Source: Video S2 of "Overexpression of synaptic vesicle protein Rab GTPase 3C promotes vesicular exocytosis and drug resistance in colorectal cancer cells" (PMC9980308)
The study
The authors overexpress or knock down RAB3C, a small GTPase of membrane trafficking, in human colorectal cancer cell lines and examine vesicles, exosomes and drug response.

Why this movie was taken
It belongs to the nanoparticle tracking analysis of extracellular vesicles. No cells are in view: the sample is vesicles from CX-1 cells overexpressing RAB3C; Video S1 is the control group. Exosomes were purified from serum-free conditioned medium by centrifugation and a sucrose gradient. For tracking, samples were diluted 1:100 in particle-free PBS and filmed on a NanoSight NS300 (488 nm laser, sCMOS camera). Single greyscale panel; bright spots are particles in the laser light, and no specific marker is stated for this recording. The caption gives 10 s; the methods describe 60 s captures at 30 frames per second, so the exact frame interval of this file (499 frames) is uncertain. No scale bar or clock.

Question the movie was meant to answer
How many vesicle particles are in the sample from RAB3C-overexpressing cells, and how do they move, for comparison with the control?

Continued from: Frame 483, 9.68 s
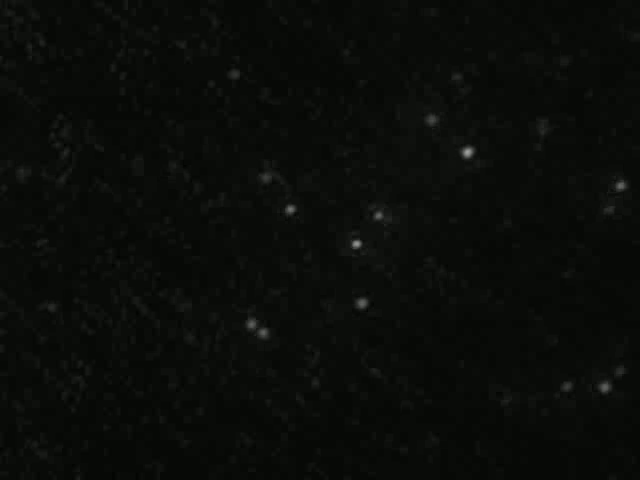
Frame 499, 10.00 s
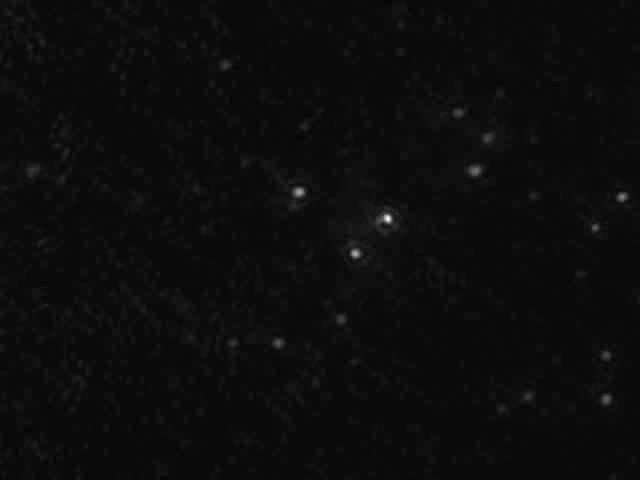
The large central scatterer is most likely still one intact body turning in the fluid. From a speck it stretched along one diagonal, became round in a ringed flare, then stretched along roughly the opposite diagonal and dimmed. Meanwhile its neighbour stayed compact, so the changing axis is unlikely to be purely optical. The two ended farther apart, unattached.

The lower-left vesicles now lie several times farther apart, so a stable doublet is ruled out: they only overlapped. The far-right pair also separated further. At upper right, the bright vesicle wandered right and dimmed while a faint newcomer below it brightened near its old position; linking by nearest position could confuse the two and distort their measured diffusion.

About fifteen vesicles remain distinct, as at the start, despite turnover through the focal depth. That supports a stable, sparse suspension. Whether RAB3C raises vesicle yield needs the control movie, and sizes need the true frame interval.

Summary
Particles purified from CX-1 conditioned medium, presumably mostly extracellular vesicles, diffuse in buffer, driven by collisions with water. With no cells present, the movie shows neither release nor RAB3C activity. Twelve to fifteen distinct particles were visible at 0.00 s and again at 10.00 s. Between them individuals wandered, reversed and crossed the focal depth; the number was lowest at about 4–6 s, then recovered. Mean-square displacement grew almost in proportion to elapsed frames and shared drift was negligible, as expected for free diffusion.

Two bodies stood apart. The large central scatterer flared and dimmed within single frames (0.92–0.96 s), stretched along changing axes (1.69 s), nearly vanished (4.46–6.99 s) and always recovered near the same place. An intact, irregular, tumbling body fits best, with depth changes probably contributing. It ended less than a tenth of the field width from its start. The neighbour was present from the start as a faint ringed spot and brightened at about 4 s, probably on entering focus. The two came close near 7.4 and 9.26 s without lasting attachment. Early in the movie, where both were tracked, each had a mean-square displacement only a quarter to a fifth of that of ordinary vesicles, so both are probably four to five times larger in hydrodynamic diameter.

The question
Partly. This field holds about fourteen clear particles on average, plus fainter candidates, without net gain or loss. The same detection finds about eight in the control movie, so this field has nearly twice as many. That direction would fit higher vesicle output, but it is one field per sample: the control has brighter stray light and a slow flow, and camera settings, dilution and starting material are not matched here. Concentration needs the observed volume and averaging over captures.

Movement is clearer: vesicles wander independently by Brownian motion. Absolute sizes remain unresolved without a length scale and frame interval; 499 frames at 30 per second would last nearly 17 s, making sizes about 1.7 times those calculated for 10 s. The control has only 240 frames for the same captioned 10 s, yet its vesicles move about as far per frame, so the two captions may not both give the true recording time.

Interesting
1. The central scatterer flickers and changes its apparent axis (1.69, 9.26, 10.00 s). It could be a vesicle clump, a protein aggregate or a large non-exosomal vesicle. I am fairly confident that it is irregular, but not of its identity. Cryo-electron microscopy, detergent sensitivity and tetraspanin-labelled tracking could separate these.

2. Close approaches usually ended in separation, including the lower-left pair that overlapped and parted (9.62–10.00 s). Vesicles may resist sticking, perhaps through surface charge and glycans, but many overlaps may be passages at different depths. Confidence is low. Three-dimensional tracking, zeta potential and repeated sizing after added salt or glycan removal could test this.

3. The slow neighbour stayed faint for about 4 s, then became one of the brightest particles without speeding up or slowing down much. Its brightness therefore probably reported depth, while its diffusion reported size. It may be a large vesicle or an aggregate carried through purification. I am fairly confident that it is large, less so of its nature. Refiltering, a steeper gradient or detergent treatment would test this, and counting such slow bodies in many fields would show whether RAB3C changes their share.

